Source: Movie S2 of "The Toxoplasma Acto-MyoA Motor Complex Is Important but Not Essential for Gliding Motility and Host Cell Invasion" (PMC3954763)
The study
The authors use conditional gene removal (DiCre recombinase, switched on with rapamycin) to delete components of the parasite's actin-myosin machinery, including the motor protein myosin A (MyoA), and test how the tachyzoites behave outside and inside host cells.

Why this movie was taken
It is part of the time-lapse analysis of extracellular parasites, next to a matching movie of the control strain (RH Δhxgprt). Here the parasites are myoA knockouts, in HBSS on a glass-bottom dish coated with fetal calf serum, with no host cell layer, at 37 °C. It is a single greyscale transmitted-light view with a 20× objective; no fluorescent marker is shown. Tachyzoites are normally crescent-shaped. The caption gives one frame per second, played at 7 frames per second; about half of the frames in the file appear to be repeats. The printed clock (minutes:seconds) runs from 00:00 to 09:30. Scale bar 10 µm.

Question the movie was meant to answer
What does a parasite without MyoA do on a coated surface over time, and does its position, orientation or shape change?

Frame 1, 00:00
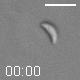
A single *Toxoplasma* tachyzoite without myosin A lies on the serum-coated glass with no host cell to enter, so whatever it does will reflect its own motility and grip on the surface. A tachyzoite is a polarised cell: its apical end carries the conoid and secretes adhesins from micronemes, while spiralling subpellicular microtubules and the inner membrane complex under the plasma membrane hold its curved shape. In the standard model, MyoA is anchored to that inner complex and drives short actin filaments rearward. The filaments are coupled to adhesins such as MIC2 gripping the substrate, so the cell slides forward. In other work, wild-type tachyzoites glide in circles or helices at around a micrometre or more per second, or twirl upright. The test is whether a cell lacking this motor can still move, perhaps through another myosin or a different force, or only sits, rocks or drifts.

Here the parasite keeps the normal crescent, roughly 7–8 µm end to end, and lies lengthwise in the plane of the glass, so its cortical skeleton appears intact without MyoA. One end tapers more sharply and is possibly apical, but the conoid is not resolved. A single frame cannot show whether it is firmly attached or moving.

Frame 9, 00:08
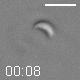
The parasite glides without MyoA: after about five seconds almost still, it makes a short forward step along its own curve. Between 00:05 and 00:07 the whole cell advances roughly 2 µm, about 1 µm per second, then nearly halts by 00:08. The tapered end leads and the rear follows into space the body has just left, so the cell turns as it travels. Passive drift would not readily follow the body's arc, or start and stop so abruptly. The leading position supports the tapered end being apical.

Such a step needs rearward force on adhesins gripping the serum coat, then release at the back. Another myosin may supply it: in other work MyoC spreads from the rear pole along the pellicle when MyoA is lost (PMC4231161), though an actin- or membrane-flow-based force is possible. The wait then sudden advance could mean grip and release are poorly coordinated, but a wait alone is not a MyoA defect, because the control parasite also stays in place for about 14 seconds before it starts circling. The crescent also looks more strongly bent, perhaps from flexing or a slight roll.

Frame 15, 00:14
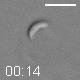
The parasite takes a second forward step and is now clearly gliding in a circle without MyoA, so the near-halt at 00:08 was only a pause. In the next second the cell slides about 2 µm along its own arc, then slows to a creep through 00:12 and is almost still by 00:14. The tapered end leads again and the rear follows its path. In all, the cell advances nearly 4 µm, about half its length, and turns roughly 70°.

The turning radius of 3–4 µm is close to the curve of the body, so the rigid crescent probably sets the path. Wild-type tachyzoites also circle on their side (PMC3906025). The control parasite pauses too, but between pauses it runs at 2–4 µm per second and can finish a lap in about five or six seconds. What differs here is that the fast phase lasts only about a second.

The burst followed by a decay may mean tension builds against an adhesion that then lets go, with weaker force driving the creep. A motor that engages briefly and then runs out of coupled adhesins would look similar. The crescent opens only slightly, so the bend seen earlier is minor.

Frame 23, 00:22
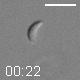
The parasite keeps gliding along the same arc, but only as a slow creep that runs down to a stop. From 00:14 to about 00:18 it advances a little over 1 µm, roughly 0.3 to 0.4 µm per second, and turns another 20° or so in the same direction. It then stays almost still to 00:22. There is no burst this time, so whatever force replaces MyoA can also move the cell gently, probably against adhesions that resist or release slowly.

As it slows, the leading end fades and blurs while the body looks broader and its inner edge straighter. The cell is probably rolling slightly or lifting its front off the serum coat, rather than reshaping its stiff cortex. A lifted front would leave fewer adhesins engaged and could explain the stall, though loss of motor force would do the same. The trailing end now looks the sharper one, so taper is a weak guide to polarity; the consistent direction of travel is better evidence for which end is apical.

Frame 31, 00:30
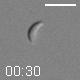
The parasite stays stalled for these eight seconds, held on the serum coat while whatever replaces MyoA produces no net glide. Both ends stay within about half a micrometre of where they were and the crescent keeps its heading, so this pause is longer than the earlier ones. Holding position this steadily suggests that some adhesins still grip the coat, so the missing step is probably productive rearward force or release of the grip, rather than attachment itself.

The one gradual change is in the profile: the body looks slimmer and its inner edge more hollow by 00:30, reversing part of the broadening seen at 00:22. A small roll back onto its side fits better than remodelling of the stiff microtubule-supported cortex, though a slight focus shift could contribute. The leading end remains faint, so a lifted, poorly engaged front is still possible, but the stall alone cannot separate that from a loss of motor force.

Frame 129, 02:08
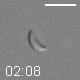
The parasite stays stalled for about another minute, then recovers and resumes the same circular glide, so losing MyoA leaves a motility that halts and restarts rather than one that fails for good. It barely moves until about 01:30, when it begins a very slow creep of roughly 0.1 µm per second, with the same end leading. By 01:56 this has carried it about 2 µm along the arc and turned it by more than 30°. It then waits about eight seconds and steps forward almost 2 µm, mostly between 02:04 and 02:07, peaking near 1 µm per second and turning about 25° more before halting again.

The cell therefore moves in two ways, a long creep and a sudden step. Both probably reflect occasional engagement of a remaining force with adhesins, or delayed release of the grip; the movement cannot identify which. The crescent and turning direction persist, consistent with a stable cortical skeleton guiding the path. The leading end now shows clearly as the cell turns, so its earlier faintness may have been orientation-dependent optical contrast, which weakens the lifted-front explanation.

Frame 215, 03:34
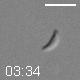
Without MyoA the parasite makes its longest run of the movie so far, then parks and grips the serum coat with no net glide. After a two-second halt it restarts at 02:09 and slides nearly 5 µm along its arc by 02:18, at up to about 1 µm per second. It then creeps, takes a smaller step from 02:31, and slows to a stop by about 02:42. In all it covers roughly 7 µm and turns just over 100° on the same circle of about 4 µm radius, with the same end leading. A remaining force can therefore stay engaged for several seconds, not only for single steps.

From 02:42 to 03:34 both ends hold their places. A loose cell this small would be expected to jiggle or drift in saline, so adhesins probably still anchor it, while the remaining motor force is disengaged or too weak to break that grip. The intact crescent argues against gross cortical damage. Its shading has changed with heading, so the earlier suggestions of rolling now look weaker, since direction-dependent optical contrast could explain much of them.

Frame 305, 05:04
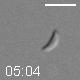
The parasite stays parked, so without MyoA its stall has now lasted well over two minutes, from about 02:42, far longer than any earlier pause. Both ends lie within about half a micrometre of their 03:34 positions with the same heading, and the cell holds there throughout.

The cell does not swivel either, so it is probably held at several points or along its length; a single tether should let a cell this small pivot in saline. Those contacts could be adhesins still gripping the serum coat or passive stickiness. In other work myoA knockouts resist flow as well as wild-type parasites do (PMC5242020), so strong attachment without this motor is expected. The missing step is probably enough rearward force, or shedding of the grip at the back, but a motionless cell cannot separate the two. Its crescent persists. The whole cell darkens for a few seconds around 04:36 and 04:46 and then looks as before, without moving, which fits brief focus shifts better than a roll.

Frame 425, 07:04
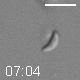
The parasite stays parked on the serum coat, so without MyoA its stall has now lasted more than four minutes, from about 02:42 to 07:04. Its two ends stay within about half a micrometre of their 05:04 positions with the same heading throughout.

A blurred object, probably floating debris, drifts roughly 5 µm toward the cell's inner curve after 06:34, mostly in the first ten seconds or so. Loose material nearby is therefore moving while the parasite neither shifts nor swivels. This strengthens the case for firm anchoring, though the object is out of focus and may sit higher, in freer fluid. Whether it touches the cell is unclear, and the parasite shows no response.

The stiff crescent persists with only slight changes in its profile. Grip clearly outlasts propulsion, but adhesins still engaged and passive stickiness both remain possible.

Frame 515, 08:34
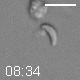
The parasite breaks free after being parked for about five and a half minutes and glides again, so neither its propulsion nor its ability to release was permanently lost without MyoA. It keeps the same pose until 08:11. Both ends then advance about 2 µm between 08:12 and 08:15, fastest in the first second at about 1 µm per second, before slowing to a near-halt by 08:26. The crescent turns about 60° along its own curve, with the rear following the front, as in earlier burst-and-decay steps. Irreversible sticking is now unlikely; releasable adhesins fit better. A sporadic calcium-triggered burst of adhesin secretion could have restarted it, but that is a guess.

The blurred object has stayed beside the leading part of the inner curve for over a minute and shifts nearly 2 µm as the cell moves off, so it is probably stuck to or pushed by the cell. A larger granular body, perhaps a cell or debris, comes into focus nearby by about 07:30 and is settled by about 07:54. The parasite restarts only about 18 seconds later and then passes within roughly 1 µm without visibly touching it, so the body is not clearly the trigger for the restart or the cause of the new stop.

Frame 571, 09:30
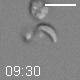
The parasite makes one more small glide and then stalls again, so without MyoA its movement stays intermittent to the end of the movie. From about 08:36 to 08:49 both ends creep just over 1 µm along the same arc, at only 0.1 to 0.2 µm per second, and the cell turns about 20° with the same end leading. It then holds position and heading through 09:30.

A particle drifts in from about 09:11 and comes into focus roughly 3 µm from the leading end, while the parasite does not shift or swivel. This further supports anchoring.

Over nine and a half minutes, position and heading change in steps while the crescent persists, so MyoA is not strictly required for circular gliding. The control parasite makes about five laps in one minute and then also parks, without restarting, for its last 66 seconds. A stall is therefore not unique to the knockout; what this cell lacks is fast gliding kept up from lap to lap. MyoA probably makes force more sustained, or better coupled to adhesin release. The remaining force, whether MyoC or a myosin-independent process, cannot be identified here.

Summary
This *Toxoplasma* tachyzoite glides without MyoA, but only in steps and creeps separated by stalls. In the standard model, MyoA drives actin filaments coupled to gripping adhesins rearward; here another force must act on the substrate, with adhesins released at the back. The cell advances in bursts at 00:05–00:07 and just after 00:08, creeps to about 00:18 and then stalls for over a minute. It creeps again from about 01:30 to 01:56, steps at 02:04–02:07, makes its longest run at 02:09–02:18, steps once more from 02:31 and parks by about 02:42. It then holds for about five and a half minutes. The cell frees itself at 08:12, turns about 60° by 08:26, makes a last small creep at 08:36–08:49, and holds to 09:30. It completes just over one lap, ending close to its starting pose, at an average of only about 0.04–0.05 µm per second. The persisting crescent suggests a stable cortex guided the path.

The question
A parasite without MyoA can stay attached and glide in a circle, with long halts. Position and orientation change: compare 00:00, 00:22, 02:08 and 07:04, with the same end leading throughout. By 09:30 the heading has turned roughly 370°. Shape barely changes: the ends stay about 7–8 µm apart, and differences in profile fit a slight roll or direction-dependent contrast. The control parasite circles on a similar radius but completes about five laps in one minute, mostly at 2–4 µm per second, then also stops for over a minute. One cell of each strain cannot give the fraction that glide, typical speeds, or the source of the remaining force. In other work myoA knockouts travel about one body length at roughly 0.3 µm per second when moving (PMC5242020), so this cell seems representative in kind.

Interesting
1. The fastest single second covers about 2 µm, within the control's range, but most steps reach only 0.6–1 µm per second and the cell is parked for well over half the movie. Losing MyoA may therefore reduce both usual speed and, more strongly, the time gliding is sustained. Confidence is moderate, from one cell of each strain. Track many knockout and control cells, comparing step speed and pause length, then remove MyoC or inhibit actin in the knockout.

2. The cell restarts from a stall of over five minutes without visibly losing its grip, and knockouts attach normally under flow in other work (PMC5242020). Release or force may be switched on episodically, perhaps by calcium-triggered adhesin secretion. The stall is certain, but the trigger is a guess. Image a calcium reporter during gliding, and combine traction-force measurements with mutants in ROM4, a protease needed for normal adhesin shedding (PMC2858701).

3. All travel follows one direction, counterclockwise as displayed. The control and the crescent-shaped gap45 knockout in the companion movies turn the same way, the sense reported for circular gliding (PMC3906025). Handedness therefore does not seem to need MyoA. It may come from cell shape: in one model, the asymmetric cell outline is needed for actin flow of consistent handedness (PMC11631758). Confidence is fairly good that the sense is shared, low for the cause. Score handedness across many cells, including spherical ones and mutants with altered subpellicular microtubules.

